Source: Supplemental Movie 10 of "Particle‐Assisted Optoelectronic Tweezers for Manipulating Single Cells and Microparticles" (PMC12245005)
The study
The authors use optoelectronic tweezers (OET), in which a projected light pattern on a photoconductive chip creates a local non-uniform AC electric field that exerts dielectrophoretic (DEP) forces. Negative DEP means a push away from the light spot, positive DEP a pull towards it. They test silver-coated silica (Ag-SiO2) microspheres, steered by light, as intermediaries for moving cells.

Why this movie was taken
It examines how the electrical setting affects human 293T cells, before they are used for indirect manipulation. Suspended cells (about 15-20 µm across) are in low-conductivity sucrose buffer, with Ag-SiO2 microspheres (about 20 µm) in at least part of the movie. The AC signal is 10 Vpp at 50-250 kHz; the frequency is printed on the frames. The view is greyscale, with no fluorescent marker described; the saturated white patch is presumably the projected light. The movie opens with a title card; the last frame is a single field. No clock or scale bar is seen in the frames checked, and the frame interval is not stated.

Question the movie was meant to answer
How do 293T cells move relative to the light spot, and to an Ag-SiO2 microsphere, at different AC frequencies?

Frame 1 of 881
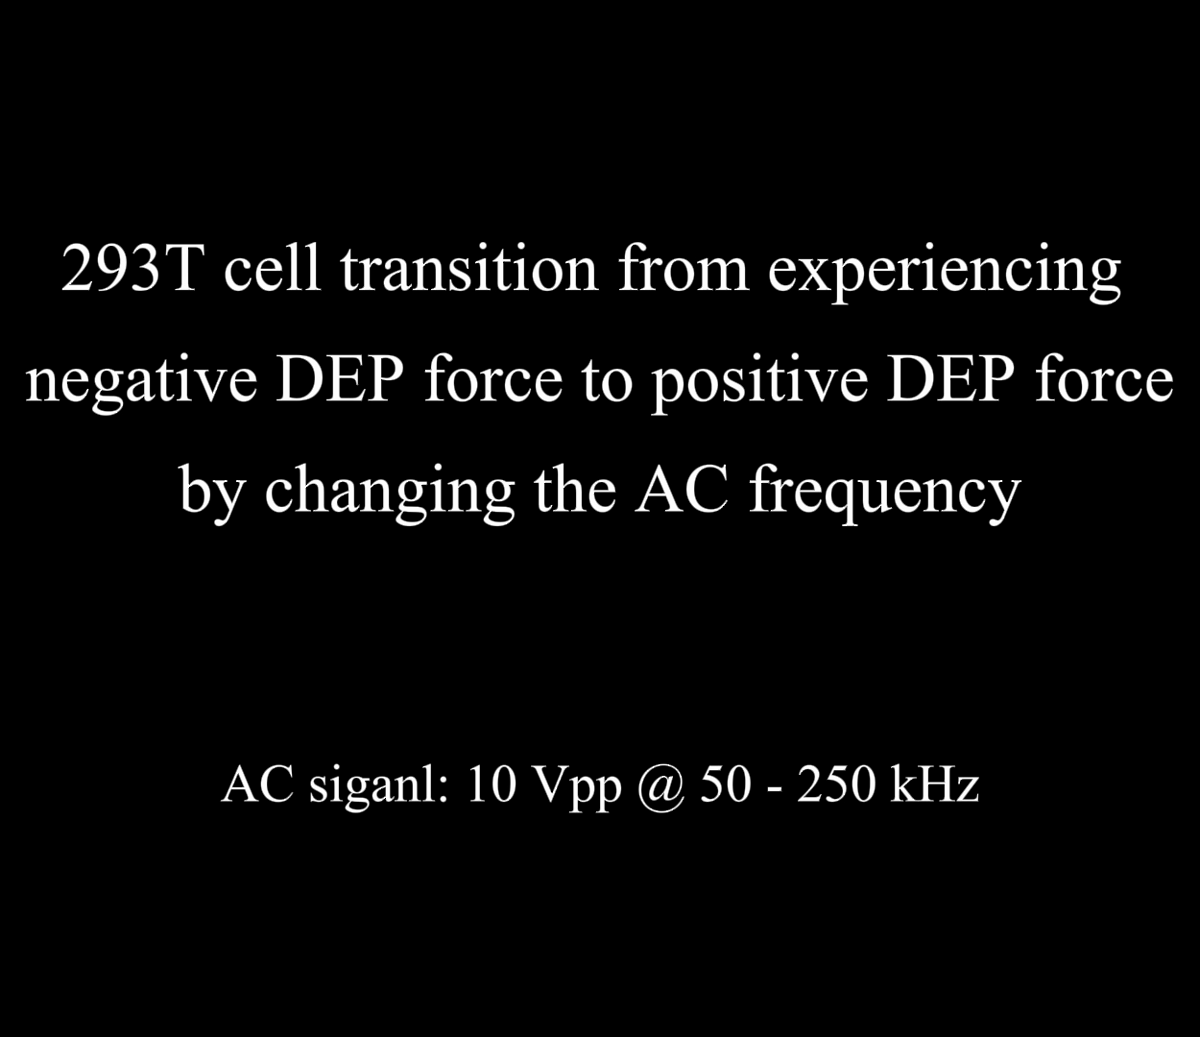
A suspended 293T cell, a human embryonic kidney line, behaves electrically as a conductive, ion-rich cytoplasm wrapped in a thin insulating plasma membrane. The low-conductivity buffer makes that contrast matter, while its sucrose supplies the osmotic support that salt normally would. In other mammalian cells, the intact membrane blocks current at low frequency, so the cell polarises less than its surroundings and is pushed from strong field (negative DEP). At higher frequency the membrane passes current capacitively and exposes the cytoplasm to the field, so the cell is pulled in (positive DEP). The crossover depends on buffer conductivity, cell size and membrane capacitance, which rises with folds and microvilli, so cells need not all switch together. Such movement would be passive, not crawling or signalling.

Light on the photoconductive chip sets where the field is strong. A silver-coated microsphere probably concentrates field around itself too, giving cells a second place to be drawn to or repelled from.

The experiment probes whether the sign of the force reverses between 50 and 250 kHz at 10 Vpp. This frame is only a title card announcing a negative-to-positive transition; it shows no cells, so their starting positions, health and response remain unknown.

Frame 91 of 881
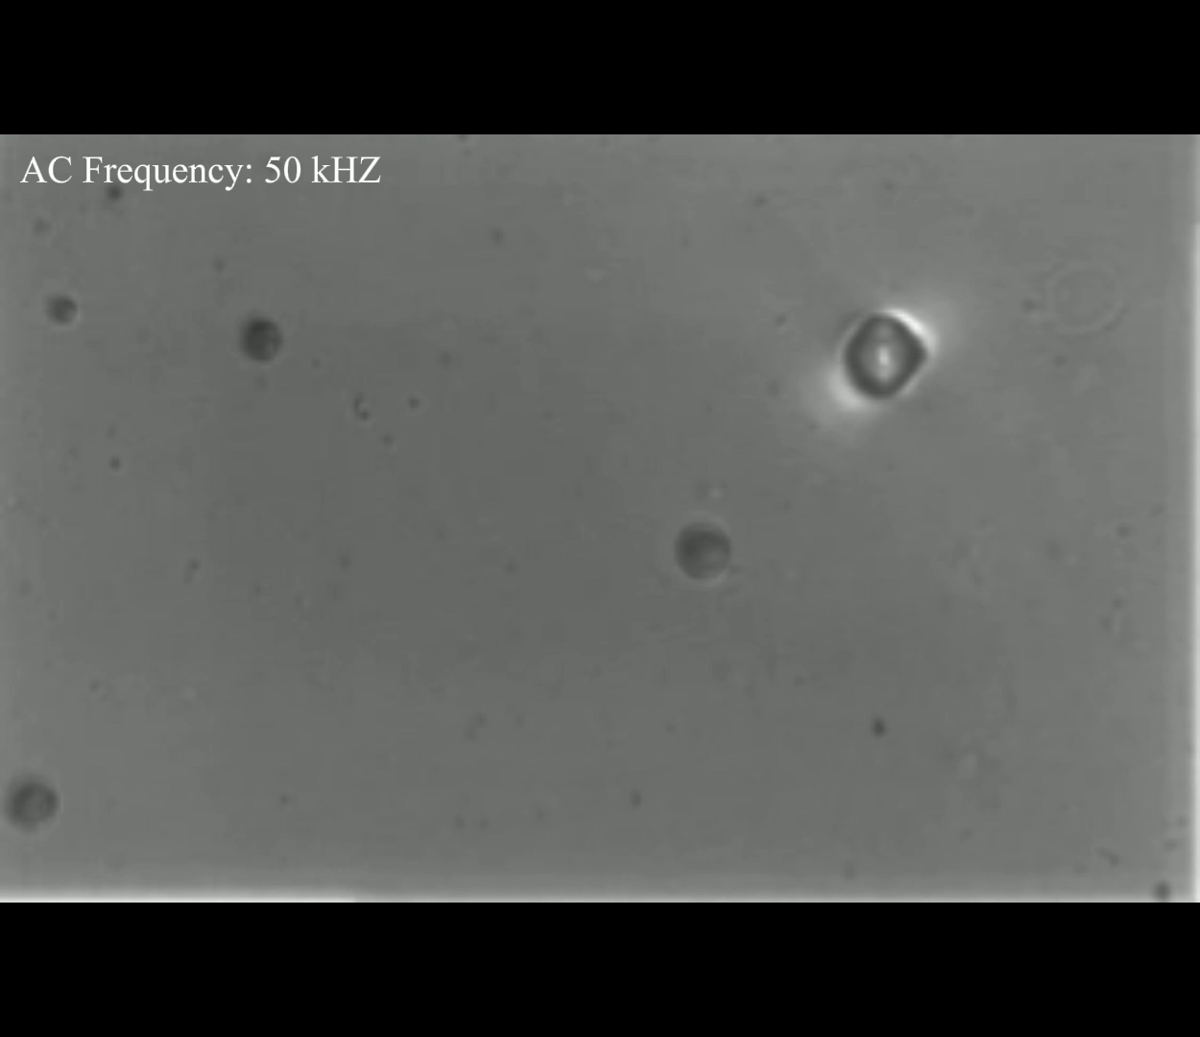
The cells, now visible at 50 kHz, are probably in the regime where the intact membrane still shields the cytoplasm and the net force is repulsive. Several round, separate bodies of unequal size are presumably suspended 293T cells. Their rounding fits a cortex under tension without adhesion to flatten it, and their smooth outlines show no obvious blebbing or lysis, though this does not prove that the membranes are intact. The smallest may be a shrunken cell or a fragment; differences in size and membrane condition would shift each body's crossover frequency.

The larger, refractile body with bright flanks is probably the Ag-SiO2 microsphere, perhaps lit by the projected pattern, but its identity is uncertain. The nearest cell lies more than one cell diameter from it, and none touches it. That spacing is compatible with negative DEP, but also with chance placement or a field too weak at that distance. With only a title card before this frame, no displacement can be measured, so this is a baseline rather than evidence of repulsion.

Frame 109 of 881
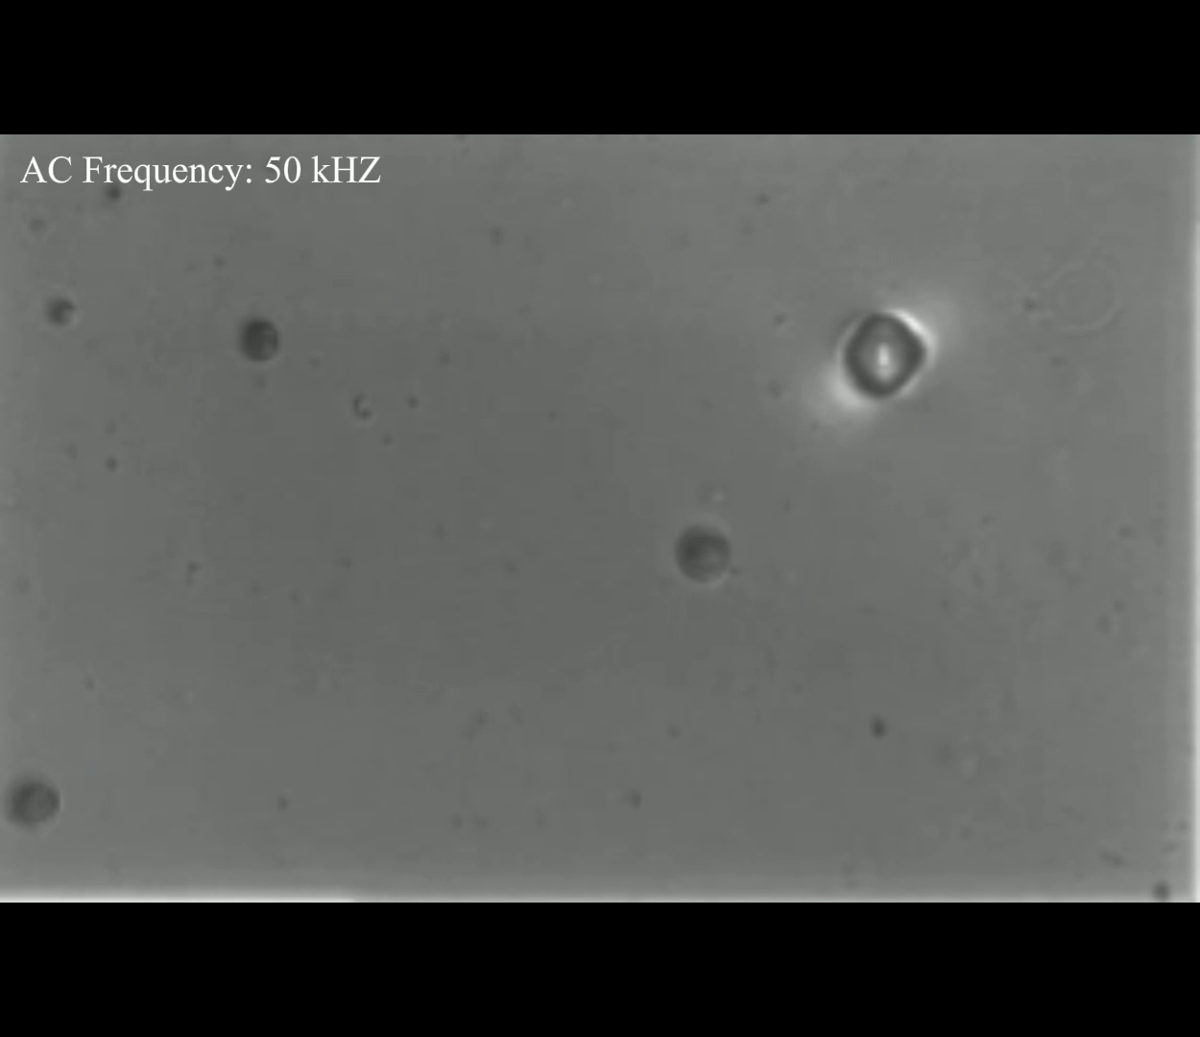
The 293T cells stay essentially where they were at 50 kHz: neither the cell nearest the presumed microsphere nor the more distant ones make a displacement clearly above frame-to-frame jitter. Any net force on them is therefore too weak to produce visible travel over this interval. That does not argue against negative DEP, because the force depends on the gradient of the squared field and falls off steeply with distance. No saturated light spot lies beside any cell, and the nearest cell is still more than a diameter from the microsphere, so these cells probably sit in nearly uniform field. Weak sticking to the chip surface could also hold them.

The cells keep their round outlines with no visible swelling or collapse, so this exposure causes no gross osmotic or electrical damage, although subtle membrane leakage would not show. The stillness does suggest that bulk flow is slight, which would make later directed movement easier to attribute to the field.

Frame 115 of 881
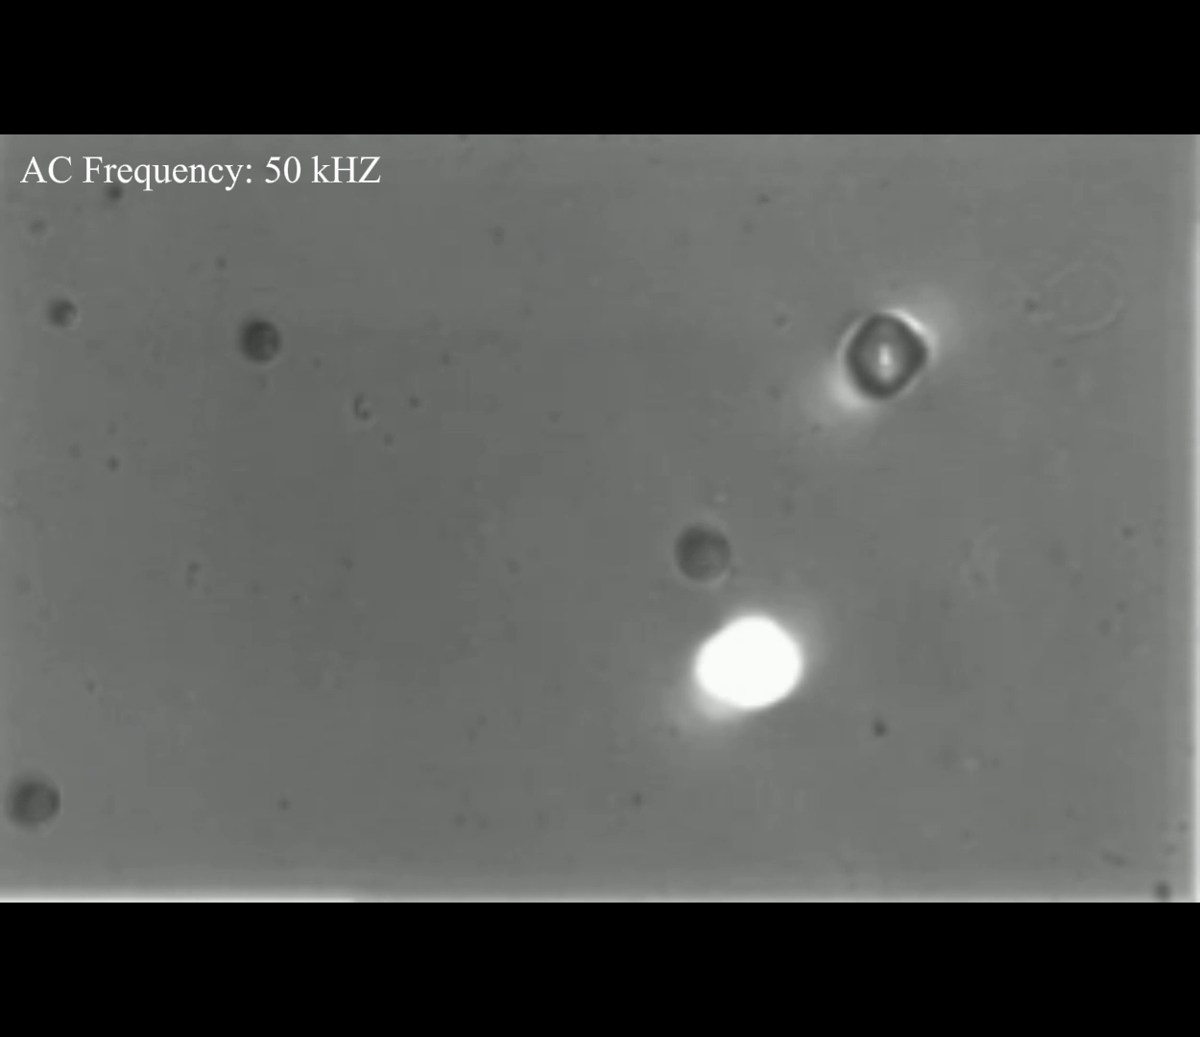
The 293T cell nearest the newly switched-on light spot now probably sits in the fringe of a steep field gradient, but it has not yet moved. The saturated spot, nearly two cell diameters across, has appeared less than one diameter from the cell's edge. Light should make the chip conductive there, so the AC voltage drops across the liquid above it. At 50 kHz the cell's membrane probably still charges each half-cycle and screens the cytoplasm, predicting a push away from the spot.

Its unchanged position does not contradict this. A cell this small has negligible inertia, so drift would begin almost at once, but displacement needs time to build against viscous drag. A weak force at this distance, a frequency near crossover, or slight surface adhesion would also look the same. The cell stays round, with no visible lysis. The distant cells and presumed microsphere also hold position, consistent with a local field.

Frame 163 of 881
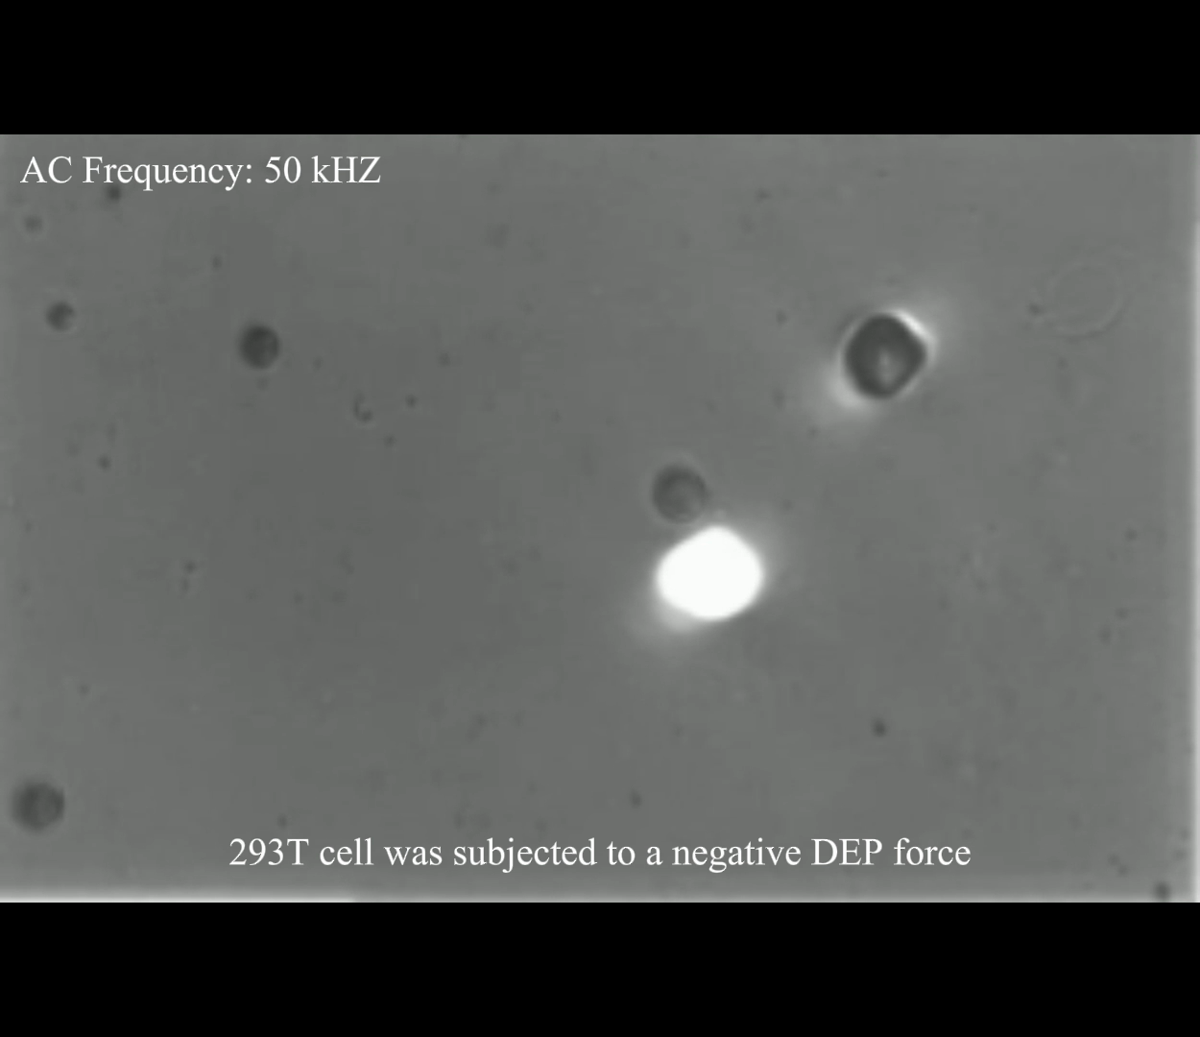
The 293T cell nearest the light is now driven away from it, the behaviour expected if its membrane still screens the cytoplasm at 50 kHz and leaves the cell less polarisable than the buffer. As the spot advances, the cell retreats ahead of it by just over one diameter, sidestepping slightly to the flank opposite the spot's centre. This fits the authors' caption of negative DEP and makes firm surface adhesion unlikely for this cell.

The spot travels farther than the cell, so the gap narrows from just under one diameter to about a third. Viscous drag probably limits the cell's speed, allowing the moving field to catch up until repulsion strengthens.

Distant cells shift only slightly and not in the same direction, while the presumed microsphere stays put, arguing against bulk flow. Local light-induced electro-osmotic or thermal flow remains possible. The cell stays round with no visible blebbing, consistent with passive displacement.

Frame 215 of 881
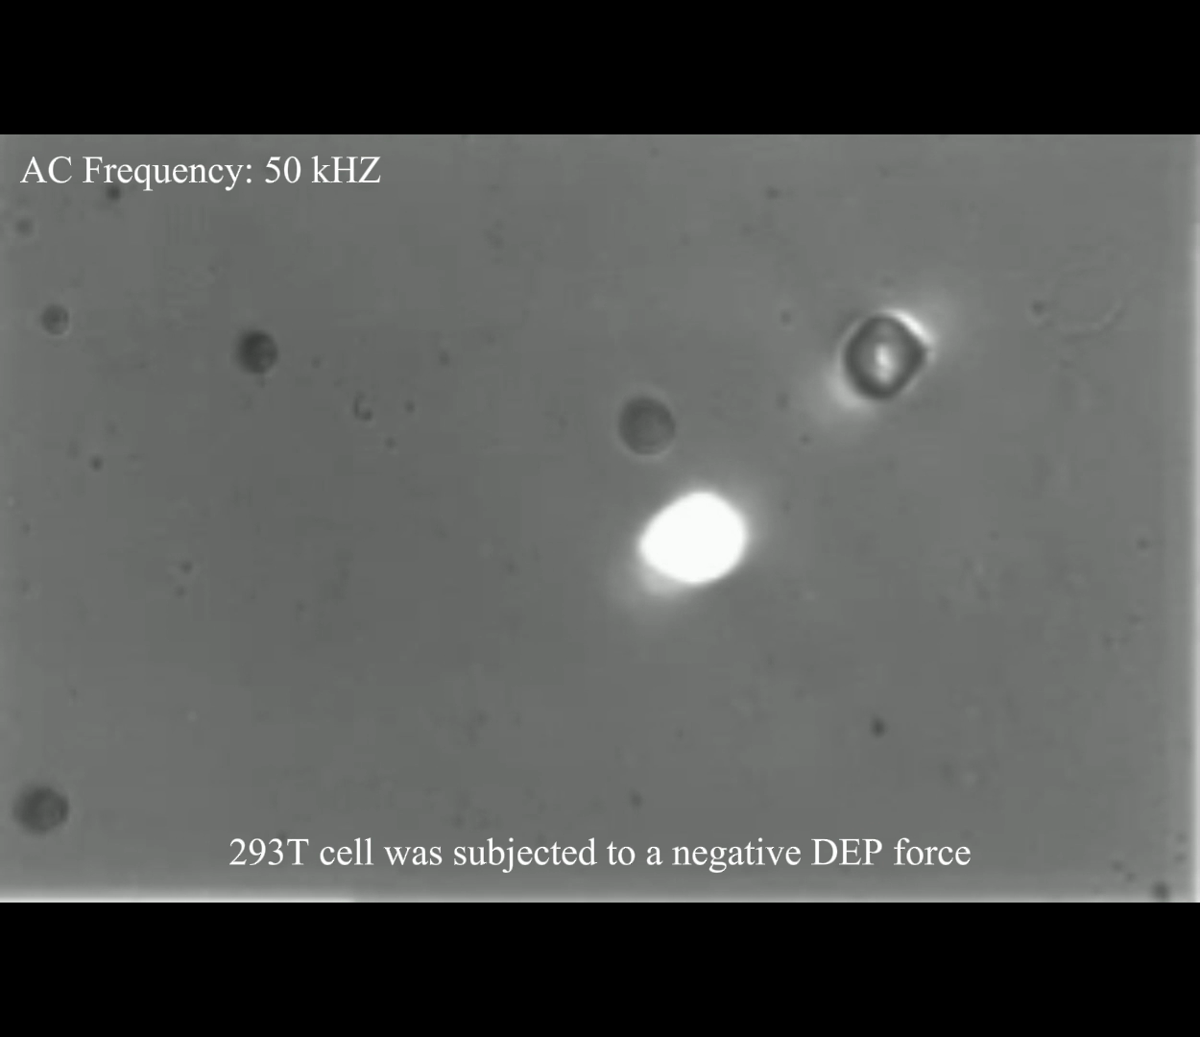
The 293T cell is still repelled at 50 kHz, and its motion now shows that the push acts across open liquid. While the spot advances, the cell retreats ahead of it. Once the spot stops, the cell keeps drifting outward, roughly along the line from the spot's centre, so a gap of about half a diameter or less widens to about one cell diameter.

Viscosity stops a body this small almost instantly, so it cannot be coasting; a force or local flow must still be acting. Its steps shorten as the gap grows, as expected if negative DEP weakens with the field gradient. An outward light-induced flow could still contribute.

The distant cells shift only slightly and do not follow it, which argues against bulk current. The cell's distance from the presumed microsphere barely changes, giving no clear evidence of attraction or repulsion there. The cell remains round without visible blebbing, so the movement causes no gross damage.

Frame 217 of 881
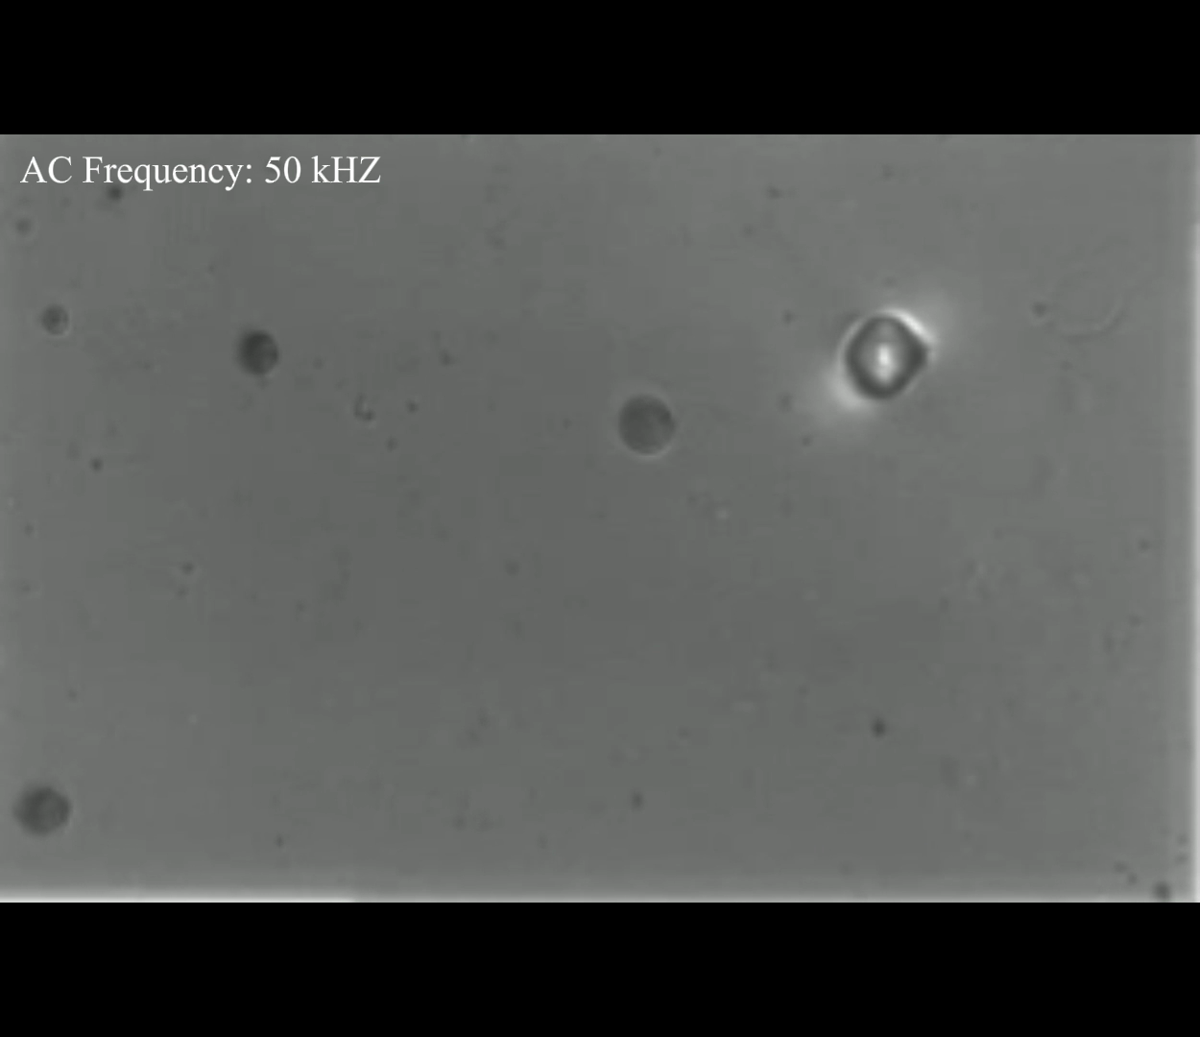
The nearest 293T cell has probably just lost the force that was driving it. With the light spot gone, the chip beneath should become resistive again, so the AC voltage drops mostly across the chip and the steep field gradient in the liquid collapses, even though the label still reads 50 kHz. The cell stays where it was, to within jitter. Two frames are too few to show that its drift has stopped. The caption vanishes with the spot, so an edit cut is also possible. If the cell stays put from here, that would tie its earlier retreat to the light rather than to steady flow.

The area the spot covered holds no cell, so none had been drawn in and hidden under the glare, which fits repulsion. The displaced cell keeps its round, smooth outline, with no gross damage. The presumed microsphere keeps its bright flanks, so they do not depend on this spot.

